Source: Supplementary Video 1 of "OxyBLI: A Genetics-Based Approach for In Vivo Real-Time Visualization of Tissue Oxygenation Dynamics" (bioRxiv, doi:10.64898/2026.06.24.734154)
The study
The authors use the oxygen dependence of Akaluc luciferase with its substrate AkaLumine to follow cellular oxygen level (COL) in chosen cells of living mice and rats while inhaled oxygen and other conditions are changed.

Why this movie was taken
It compares cell types in isoflurane-anaesthetised, spontaneously breathing mice given AkaLumine-HCl. Five clips play in turn: Striatum (AAV, neurons), then Cre lines Emx1 (excitatory neurons; head region measured), VGAT (inhibitory neurons), αMHC (cardiomyocytes) and Alb (hepatocytes), all expressing Venus-Akaluc. Colour over the grey mouse image is bioluminescence intensity, read as COL. Inspired oxygen fraction (FiO2; room air 0.21) and a clock, apparently h:min:s, are printed at the top; the COL trace is drawn at the bottom. The striatum mouse gets 0.1 and 0.05; the others 0.1 and 1.0. Imaging was 0.1 frame/s for striatum, 1–10 frames/s for the others. Whether the clock restarts with each clip is unsure. No scale bar is visible in the frames supplied.

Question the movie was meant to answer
Does the signal change when FiO2 changes, how quickly, and does the response differ between cell types?

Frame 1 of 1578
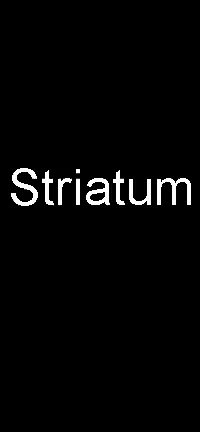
Striatal neurons, deep in the forebrain, live on a continuous oxygen supply: haemoglobin loads in the lungs, the heart and cerebral vessels deliver it, and oxygen diffuses from capillaries into cells, where mitochondria consume most of it to make ATP. Cellular oxygen is therefore a balance between delivery and use, with little stored in brain tissue. In this first mouse, AAV-transduced striatal neurons carry Akaluc, which oxidises AkaLumine using oxygen and ATP and emits light that is red-shifted enough to escape through brain and skull. If oxygen limits the reaction, light output should follow the oxygen inside those neurons, although substrate supply, ATP and blood absorption could also alter it.

The experiment will lower inspired oxygen from 0.21 to 0.1 and 0.05. The anaesthetised mouse breathes for itself, so its chemoreflexes, heart and cerebral vessels can partly compensate, while isoflurane probably blunts breathing and dilates brain vessels. Later clips ask whether cortical neurons, heart muscle and liver, with their different blood supplies and oxygen demands, respond differently.

The neurons' present state cannot be judged: this frame only names the striatum, with no animal, bioluminescence, FiO2 or trace yet, so its darkness does not mean hypoxia.

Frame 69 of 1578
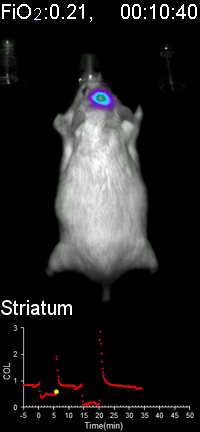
Striatal neurons lost roughly half their oxygen-dependent light output while the mouse breathed 10% oxygen, and they are just starting to regain it. In room air COL held near 0.83, apart from a brief dip to about 0.75 and a return, so delivery and use were roughly balanced. It touched 0.94 just after the switch, then fell within about a minute to under 0.4, as expected if arterial haemoglobin desaturated and the neurons' mitochondria quickly drew down the little oxygen in the tissue. The spot over the forebrain dimmed and shrank in place, most simply because each neuron emitted less, not because fewer carried Akaluc.

COL then rose to about 0.5 within another minute and stayed there while FiO2 was still 0.1. Deeper breathing and dilated cerebral vessels probably restored some delivery, but AkaLumine accumulating unused could give the same rise.

Room air has just returned and COL is near 0.6, so the loss is reversible. The pre-drawn trace shows a brief overshoot to nearly 2 ahead, which the neurons have not yet reached.

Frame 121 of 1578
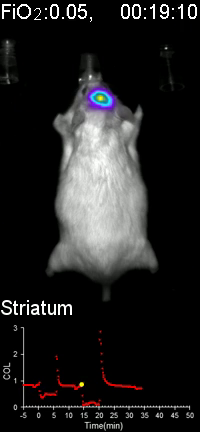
The striatal neurons regained their room-air oxygen balance and are now meeting a harsher challenge. Their light output rebounded past baseline, cresting near 1.9 on the trace, then fell to about 0.85 within roughly a minute and a half of reoxygenation. The neurons held close to that level for minutes afterwards, so 10% oxygen left no lasting loss of signal.

The overshoot probably comes mainly from vessels that hypoxia dilated, which briefly oversupply oxygen until they constrict. Akaluc can also activate AkaLumine with ATP before the oxygen-requiring step, so unused substrate or intermediate could burn off as a flash. However, a detached ear filmed in the same study, with no blood flow, gave no flash when oxygen returned after hypoxia, which weakens that second explanation.

COL dipped to about 0.7 in unchanged room air, then recovered, as it had done more mildly before the first hypoxia, perhaps through shifts in breathing or gas flow. FiO2 now reads 0.05, yet the neurons still glow at about 0.86: the lungs and blood have probably not yet lost their oxygen.

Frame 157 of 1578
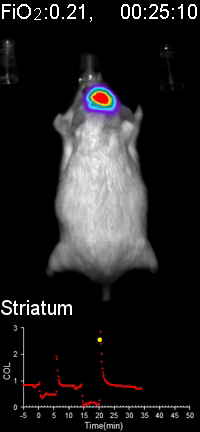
The striatal neurons lost nearly all their oxygen-dependent light in 5% oxygen, then rebounded to about three times baseline once room air returned. COL fell from about 0.85 to 0.1 within a minute, far below the 0.4 reached in 10% oxygen, so signal loss scales with the depth of hypoxia. At this FiO2 haemoglobin probably loads too little oxygen to match even anaesthetised neurons' use. Falling ATP could also dim Akaluc.

COL crept to nearly 0.2, then slid back to about 0.1 before reoxygenation. Compensatory breathing and blood flow probably helped briefly, then faltered. Substrate build-up alone would not explain the decline.

Within the next minute COL reached about 2.5, near the pre-drawn 2.9 peak, so the neurons kept functional Akaluc and enough ATP to use it. The overshoot exceeds the 1.9 seen after 10% oxygen, fitting either stronger vasodilation or more unspent AkaLumine; this movie cannot separate them.

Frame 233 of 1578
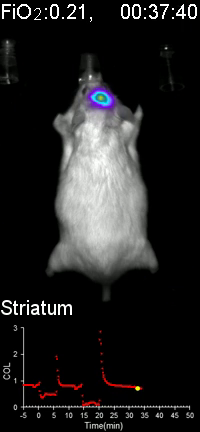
The striatal neurons spent their post-hypoxic surplus of light quickly, then sank slightly below their starting level in unchanged room air. COL fell from the overshoot to about 1.0 within two minutes and to about 0.83, the original baseline, by four. It then drifted only to about 0.77 over the next seven minutes before stepping down to 0.71 within about a minute and staying there.

The fast phase fits dilated vessels regaining tone, and perhaps some stored substrate burning off. The slow drift may be AkaLumine being cleared from blood and used up, which would dim Akaluc without any change in oxygen. Clearance cannot explain the late step, which resembles the dips in room air before each hypoxia; a change in breathing, anaesthesia, blood flow or gas supply is likelier. The glow kept its place over the forebrain and most of the signal survived, so there is no sign of abrupt, widespread neuronal failure after roughly six minutes of 5% oxygen.

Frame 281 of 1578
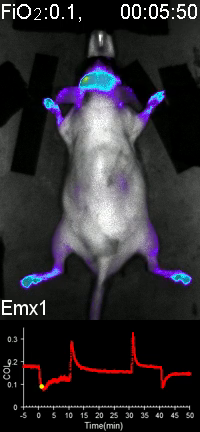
The forebrain's excitatory neurons have lost about half their light within roughly a minute of breathing 10% oxygen. Their head COL held near 0.18 in room air, then fell to about 0.09, a fractional drop close to the striatum's. The mice's absolute values cannot be ranked as oxygen, because Akaluc expression and AkaLumine supply probably differ.

The paws, ears and two flank patches, probably kidneys, dim over the same interval. Other mice from this reporter strain crossed to Emx1-Cre glowed at the ears, hindlimbs and tail (PMC10533401), and Emx1-Cre also acts in kidney tubules (PMC11521858), so cells there probably carry Akaluc too; the head signal may therefore include some skin. Such widespread dimming points to a shared cause, most simply arterial haemoglobin desaturating, rather than a failure of brain blood flow alone. Sympathetic vasoconstriction could deepen the loss in skin and kidney, and deoxyhaemoglobin absorbs more red light, exaggerating dimming everywhere.

The clock restarted with this clip, and the trace's lowest point, just under 0.08, lies slightly ahead.

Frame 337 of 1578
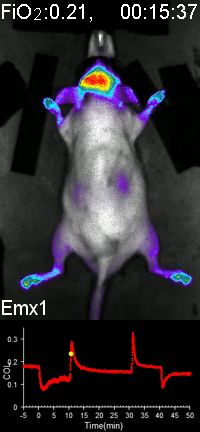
The forebrain's excitatory neurons partly recovered their light while still in 10% oxygen, and have now shot past baseline within about half a minute of room air returning. Head COL bottomed just under 0.08 at about a minute and a half, climbed to about 0.115 by five and levelled near 0.125, some two-thirds of its 0.18 baseline. A fast fall, partial recovery and plateau fit delivery settling at a new balance, probably through deeper breathing and dilated cerebral vessels; AkaLumine reaching a higher steady level could look similar. The paws and ears fell later and further, to roughly a quarter of their starting glow, then partly regained it alongside the head, so part of the recovery is probably systemic. The flank patches barely recovered.

COL is now near 0.235, still climbing towards the pre-drawn 0.29. At this moment only the head exceeds its starting level; the flank patches have jumped back most of the way, while the paws and ears lag. Hypoxia-dilated brain vessels receiving reoxygenated blood, while constricted skin refills more slowly, would explain that contrast, but regional differences in unspent substrate could too.

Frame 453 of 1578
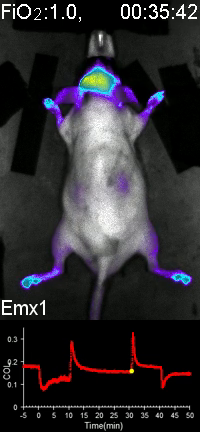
The forebrain's excitatory neurons spent their reoxygenation surplus within about three minutes of the previous frame, then held a steady room-air balance. Head COL was back at 0.18 by then, eased to about 0.165 over the next four minutes and flattened near 0.155, some 15% below its starting level. The quick decay resembles the striatum's, but this plateau barely drifts. Steady AkaLumine supply and oxygen balance would explain it; the small deficit could be a lower substrate level or slightly reduced blood flow.

The paws caught up within about half a minute, regaining roughly their starting glow close to the head's crest, and the ears briefly passed theirs. All then faded with the head but much further: by the end of this room-air period the paws, ears and flank patches held only about half their starting glow. A body-wide loss of substrate cannot by itself explain so unequal a decline; constricted or cooling skin and kidney, or AkaLumine leaving them faster than brain, are possible.

FiO2 now reads 1.0, but COL is still about 0.157: oxygen-rich gas probably has not yet washed through lungs and blood. The pre-drawn trace jumps to about 0.33, which will test whether neurons can overshoot without immediately preceding hypoxia.

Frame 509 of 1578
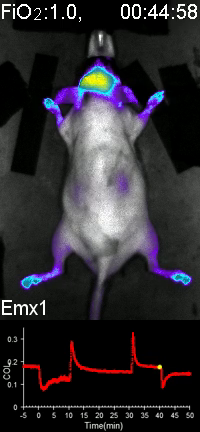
The forebrain's excitatory neurons answered pure oxygen with a brief flash, then settled only slightly above their room-air level. Head COL leapt from about 0.157 to 0.33 and fell back to 0.2 within a minute and a half, then held at 0.18–0.175 for some seven minutes.

Some 20 minutes in room air separate this flash from the 10% oxygen, so lingering hypoxic vasodilation is not needed for an overshoot. The likeliest sequence is that oxygen-rich blood first reaches vessels still dilated by isoflurane, and that hyperoxia then constricts them and trims delivery; breathing pure oxygen does constrict vessels in isoflurane-anaesthetised rats (PMC8144325, muscle). Burning off a pool of unspent substrate could add to the flash, but the study's detached ear, which has no blood flow, brightened in pure oxygen without any such flash. A plateau some 12% higher therefore probably reflects adjusted flow, though AkaLumine supply could also cap the light.

The paws and ears brightened more modestly and later, then faded, so the response was body-wide but strongest in the head. The pre-drawn trace next dips to about 0.09 on leaving pure oxygen, a test of both explanations.

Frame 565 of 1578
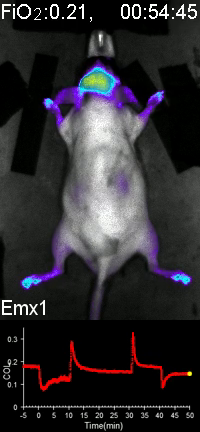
The forebrain's excitatory neurons briefly lost about half their light on leaving pure oxygen, even though they were returning only to ordinary room air. Head COL fell from about 0.175 to 0.09 within roughly a minute, nearly as low as in 10% oxygen, then climbed to about 0.14 within three minutes and flattened near 0.147.

This undershoot mirrors the hyperoxic flash. It would follow if vessels constricted by pure oxygen, or breathing weakened by it, took a minute or more to readjust, making it a real oxygen dip. A drained substrate pool refilling could look the same, but the study's detached ear returned to its room-air light without undershooting, so a circulatory or breathing cause is likelier.

The forepaws, ears and flank patches also fell, by roughly a third to a half, and the hind paws by about a fifth, but unlike the head none of them clearly rebounded. Only the brain therefore restored its balance quickly, as expected of strongly regulated cerebral flow; skin and kidney may have stayed constricted or short of AkaLumine. The head's final plateau, about 20% below the starting level, is flat, with no sign of progressive failure of the neurons.

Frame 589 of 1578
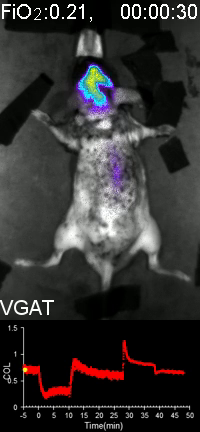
The experiment now moves to inhibitory neurons, which release GABA or glycine and load both into vesicles through VGAT. They are at rest in room air, with COL steady near 0.7 over the clip's first 30 seconds. The excitatory-neuron mouse ended with its head still glowing steadily, so its last oxygen balance appears to have held.

Inhibitory neurons occupy the whole neuraxis, and light here runs from forebrain toward hindbrain, with a faint streak along the back that is probably spinal cord. The notched head outline more likely reflects pigmented skin or fur absorbing light than neurons lacking oxygen. Paws and ears are essentially dark, which supports Emx1-lineage expression as the source of their earlier glow, although display scales may differ.

Inhibitory interneurons often fire fast and consume much oxygen in other work, so they might prove more sensitive. The pre-drawn trace falls to about 0.2 in the coming hypoxia, but this mixed brain-region signal cannot isolate cell-intrinsic demand.

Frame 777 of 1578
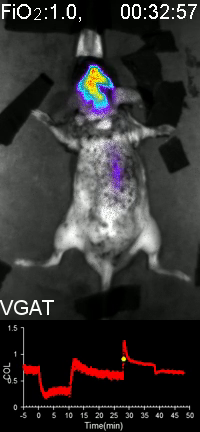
The inhibitory neurons lost more of their light in 10% oxygen than the excitatory neurons did, recovered less during it, and are now brightening rapidly in pure oxygen. COL fell from 0.7 to about 0.43 within 40 seconds and to just over 0.2 by about two minutes, then settled near 0.3, about 40% of baseline against roughly two-thirds in the Emx1 mouse. The streak along the back dimmed and returned with the brain, consistent with a systemic fall in arterial oxygen.

High interneuron oxygen demand could explain the deeper loss, but so could weaker breathing in this animal or the different brain regions sampled.

Room air brought only a modest, slower overshoot, to about 0.85, decaying to near 0.6 over some 12 to 15 minutes. More unspent AkaLumine should have given a larger one, so substrate build-up alone explains overshoot size poorly, unless substrate supply differs between mice. Pure oxygen has now lifted COL to 0.9, toward the pre-drawn 1.25. This again shows a flash long after hypoxia, suggesting that Akaluc here is also oxygen-limited in room air.

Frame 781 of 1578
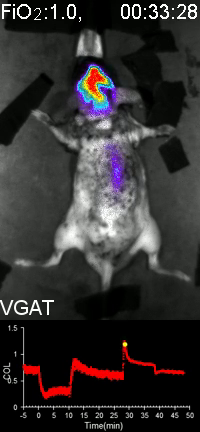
The inhibitory neurons are near the crest of their response to pure oxygen, giving about twice the light they gave in room air. COL rose from 0.9 to nearly 1.2 in 31 seconds, close to the pre-drawn 1.25 peak. The brain signal strengthened in place and the probable spinal cord streak brightened with it, so oxygen-rich blood is probably reaching much of the neuraxis.

Haemoglobin is usually almost full in room air, so pure oxygen adds mostly dissolved oxygen: little extra content, but a much higher pressure driving diffusion into cells. If isoflurane-weakened breathing had left haemoglobin partly unsaturated, the gain would be larger. Reduced light absorption by deoxyhaemoglobin could add to the brightening.

The excitatory neurons' flash was also about twofold, although their loss in hypoxia was smaller. The initial surge is therefore alike in the two cell types. That fits a sudden rise in oxygen pressure before vessels constrict, shared by both brains, but does not show equal cellular oxygen.

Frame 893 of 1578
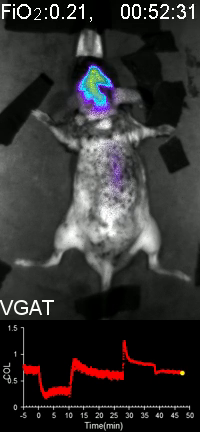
The inhibitory neurons quickly spent the flash of light that pure oxygen produced, but unlike the excitatory neurons they kept a clear gain while it lasted. COL fell from about 1.2 to 0.85 within three minutes, then eased to near 0.8, roughly a third above the 0.6 before oxygen, against some 12% in the Emx1 mouse.

Back in room air, COL stepped down to about 0.64, recovered to 0.68 and drifted to 0.65. It never fell below its pre-oxygen level, whereas the excitatory neurons' light halved. A larger sustained gain with almost no undershoot suggests that vessel constriction and breathing changes were milder in this mouse, or that AkaLumine supply limited Akaluc less. Neither proves a cell-type difference in oxygen use.

The probable spinal cord streak faded in step with the brain, so the return was shared along the neuraxis, with no sign of lasting harm.

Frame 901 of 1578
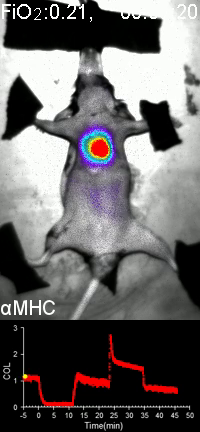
The experiment moves to cardiomyocytes, which αMHC-Cre targets, and they are at rest in room air: COL sits near 1.15, and the chest glow is compact over the heart. Heart muscle pumps continuously, so mitochondria must remake its ATP from a steady coronary oxygen supply. In other work it extracts most of the oxygen from coronary blood even at rest and relies mainly on raising flow when demand grows. Myoglobin holds only seconds' worth in reserve.

Cardiomyocytes may therefore tolerate hypoxia worse than neurons. The pre-drawn trace falls to about 0.1 in 10% oxygen and stays flat, without the partial recovery seen in neurons, then peaks near 2.7 in pure oxygen. Weaker breathing in this mouse could also deepen the loss.

The faint abdominal glow probably reflects AkaLumine background in liver or gut, or slight off-target Akaluc, rather than heart muscle.

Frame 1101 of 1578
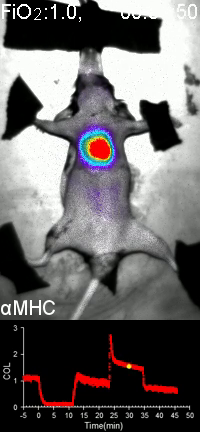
The cardiomyocytes lost about 90% of their light in 10% oxygen, with none of the neurons' partial recovery, yet regained it in room air and now keep a large gain in pure oxygen. COL fell from 1.15 to about 0.35 within a minute, reached 0.1 by three and stayed flat until reoxygenation. With extraction already high, the heart probably depends on coronary flow, which may have been unable to rise enough; weaker breathing or circulation in this mouse could do the same. Prompt recovery shows that Akaluc and its ATP supply survived.

Room air brought COL only to about 1.2, drifting to 0.9, whereas pure oxygen gave 2.7. Such a small post-hypoxic overshoot argues against simple substrate build-up, unless low ATP limited the intermediate or it burned off gradually. COL then fell quickly to 1.75 and slowly to 1.55, still some 70% above room air, so the cells were probably oxygen-limited.

The abdominal glow vanished and returned too, so whatever its source, it is oxygen-dependent rather than fixed background. In pure oxygen the head also glows faintly; uncrossed mice of this reporter strain leak a little Akaluc there (PMC10533401), so brain cells may be reporting the extra oxygen as well.

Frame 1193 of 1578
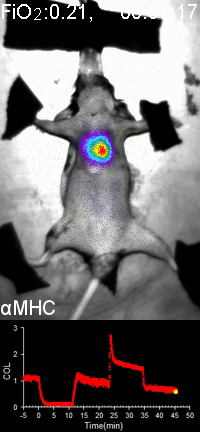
The cardiomyocytes lost the extra oxygen as soon as room air returned, and their light now declines slowly with no sign of rebound. COL slid from 1.55 to 1.45 in pure oxygen, halved to about 0.75 within roughly a minute, then drifted to 0.6–0.65 over ten minutes. The excitatory neurons dipped and recovered at this step, but the heart shows no such undershoot, so a drained substrate pool explains little here.

Light drifted down by some 15–30% per ten minutes in room air and pure oxygen alike. Falling AkaLumine is therefore the likelier cause, though gradually weakening coronary flow is possible.

COL also fluctuates more in room air than in pure oxygen, despite less light. Breath-linked swings in arterial oxygen, which full haemoglobin would smooth out, could do this. A change of imaging rate could too, since the inhibitory neurons' trace stayed smooth after they left pure oxygen, so the fluctuations cannot be read as oxygen with confidence. The abdominal glow dimmed alongside, supporting a body-wide change in oxygen.

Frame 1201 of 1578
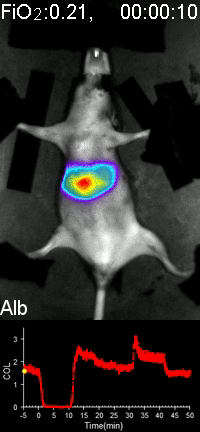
The experiment moves to hepatocytes, which express Akaluc under Alb-Cre and are at rest in room air, 10 seconds into the clip with COL near 1.6. Their light fills the upper abdomen below the diaphragm, matching the liver, while the chest and limbs stay dark. The brightest area, toward the animal's right, probably reflects thicker liver there or tissue nearer the skin rather than better-oxygenated cells.

In other work, most liver blood arrives through the portal vein after gut and spleen have taken oxygen from it, and oxygen falls further along each sinusoid. Hepatocytes may therefore have little margin when arterial oxygen drops, although the hepatic artery can partly compensate.

The pre-drawn trace falls to almost zero in 10% oxygen, lower even than the heart's, then overshoots to about 2.5 in room air. Blood-rich liver also absorbs more light when haemoglobin is deoxygenated, which could exaggerate the loss.

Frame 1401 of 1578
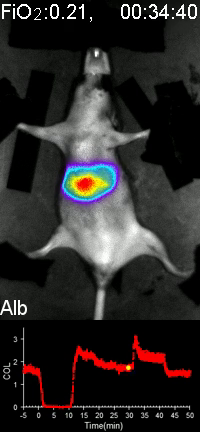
The hepatocytes lost virtually all their oxygen-dependent light in 10% oxygen, the deepest loss of the cell types at this FiO2, then recovered with a long surplus. COL halved to 0.8 within about a minute, neared zero by two and stayed flat for some eight minutes. The whole liver went dark, so neither upstream nor downstream sinusoid cells kept a clear signal. The gut probably stripped the portal blood of oxygen, and any hepatic artery compensation was too small; splanchnic vasoconstriction, falling ATP and absorption by deoxyhaemoglobin could deepen the loss, so zero light need not mean zero oxygen.

In room air COL climbed within two to three minutes to about 2.5, showing that the cells kept working Akaluc. It then took some ten minutes to ease to about 1.7, where it levelled. That is far slower than the striatal and excitatory neurons' overshoots, but comparable to the inhibitory neurons' and the heart's, so a slow surplus is not special to liver. Prolonged post-hypoxic blood flow or unspent AkaLumine held in liver could explain it. COL ended slightly above its starting level, giving no sign of lasting hepatocyte failure.

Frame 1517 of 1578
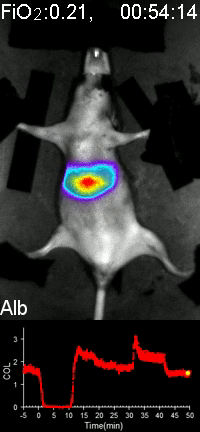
The hepatocytes gained a brief flash and then a modest, sustained rise in light from pure oxygen, and lost both once room air returned. COL jumped from 1.73 to about 3.1, fell to 2.5 within a minute or so, then eased to 2.1–2.2, some 25% above its pre-oxygen level. The heart kept about 70%, so the cells hit hardest by hypoxia did not gain most from extra oxygen. Gut uptake probably keeps much of the added oxygen out of portal blood, but AkaLumine supply could cap the light too.

This flash faded far faster than the ten-minute post-hypoxic surplus. Vessels constricting in response to hyperoxia could cut it short, whereas the longer surplus needs prolonged blood flow or a larger accumulated store of substrate.

In room air, COL dropped within about a minute to 1.5 and stayed flat, without the excitatory neurons' dip and rebound. The liver's brightest area grew and shrank in place, and the final level, about 10% below the start, suggests slightly less substrate or flow, with no sign of progressive failure.

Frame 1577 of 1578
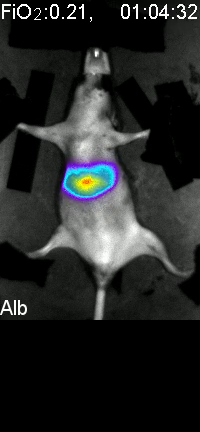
The hepatocytes held most of their room-air oxygen balance for about ten more minutes, while their light faded slightly. The glow kept the liver's outline, but its brightest core wavered and shrank, corresponding to a loss of roughly a tenth after the COL trace ended. Falling AkaLumine would explain so gentle a decline, although slightly weaker breathing or liver flow could too; there is no sign of delayed failure after the cells' near-total loss of light.

Across the movie, light in every cell type followed inspired oxygen, with most of the change within a minute or two. In 10% oxygen the loss deepened from striatal and excitatory neurons through inhibitory neurons to heart and then liver, and only the neurons partly recovered during it. Protected cerebral flow, high cardiac extraction and oxygen-poor portal blood would probably produce that order. With one mouse per type, differences in breathing, substrate supply and light absorption remain possible, so organ circulation may explain more of the ranking than cell identity does.

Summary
Lungs, blood and circulation deliver oxygen that mitochondria consume. Akaluc needs the oxygen left in each cell to emit light, so its signal reports that balance, modified by AkaLumine supply, ATP and blood absorption.

Striatal neurons lost half their light within about a minute of 10% oxygen and nearly 90% in 5%, then overshot in room air. In the Cre clips, 10% oxygen ran from trace time 0 to about 10–12 minutes. Excitatory neurons fell from 0.18 to just under 0.08 by about a minute and a half, then recovered to 0.125; inhibitory neurons fell from 0.7 to just over 0.2, then settled near 0.3. Cardiomyocytes reached a tenth of baseline by three minutes and hepatocytes nearly zero by two, both staying flat. All regained their light in room air.

About ten minutes of pure oxygen, begun at about 31 minutes (excitatory), 28 (inhibitory), 23 (heart) and 31 (liver), produced a flash, then a lower plateau that ended when room air returned.

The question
Yes: light follows FiO2 in every clip. Most of the change comes within one to three minutes. Post-hypoxic overshoots settled within a few minutes in striatal and excitatory neurons, but took about ten minutes or more in inhibitory neurons, heart and liver.

Responses differ. The losses in 10% oxygen deepen from striatal and excitatory neurons (frames 69, 281, 337) through inhibitory neurons (777) to heart (1101) and liver (1401). Sustained gains in pure oxygen were about 12%, a third, 70% and 25% in excitatory neurons, inhibitory neurons, heart and liver (509, 893, 1101, 1517).

The movie answers clearly on change and speed, but only partly on cell type: with one mouse each, breathing, blood supply and substrate could explain the differences.

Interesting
1. Pure oxygen produced a flash long after hypoxia, and excitatory neurons' light halved on return to room air (frames 509, 565). Vessels constricting in hyperoxia and relaxing slowly afterwards probably explain both: in the study's companion movie a detached ear, with no blood flow, brightened without a flash and dimmed without an undershoot. A burned-off substrate pool is less likely, though the ear's slower oxygenation could hide a small one; moderately sure. Test: record an oxygen probe and blood flow alongside Akaluc, and block constriction.

2. All three neuronal clips partly recovered light during 10% oxygen, whereas heart and liver stayed flat (69, 337, 777, 1101, 1401). Cerebral dilation probably protects neurons, though substrate build-up or differing ventilation remains possible; moderately sure. Test: ventilate mechanically at fixed arterial oxygen, measure regional blood flow and block cerebral dilation.

3. In the Emx1 mouse the paws, ears and flank patches faded to about half their starting glow in room air while the head lost only some 15%, and after pure oxygen only the head rebounded (453, 565). Regulated cerebral flow against constricted skin and kidney could explain it, but so could uneven AkaLumine loss; low confidence. Test: measure skin and brain flow by laser Doppler, keep the paws warm, and infuse AkaLumine steadily.

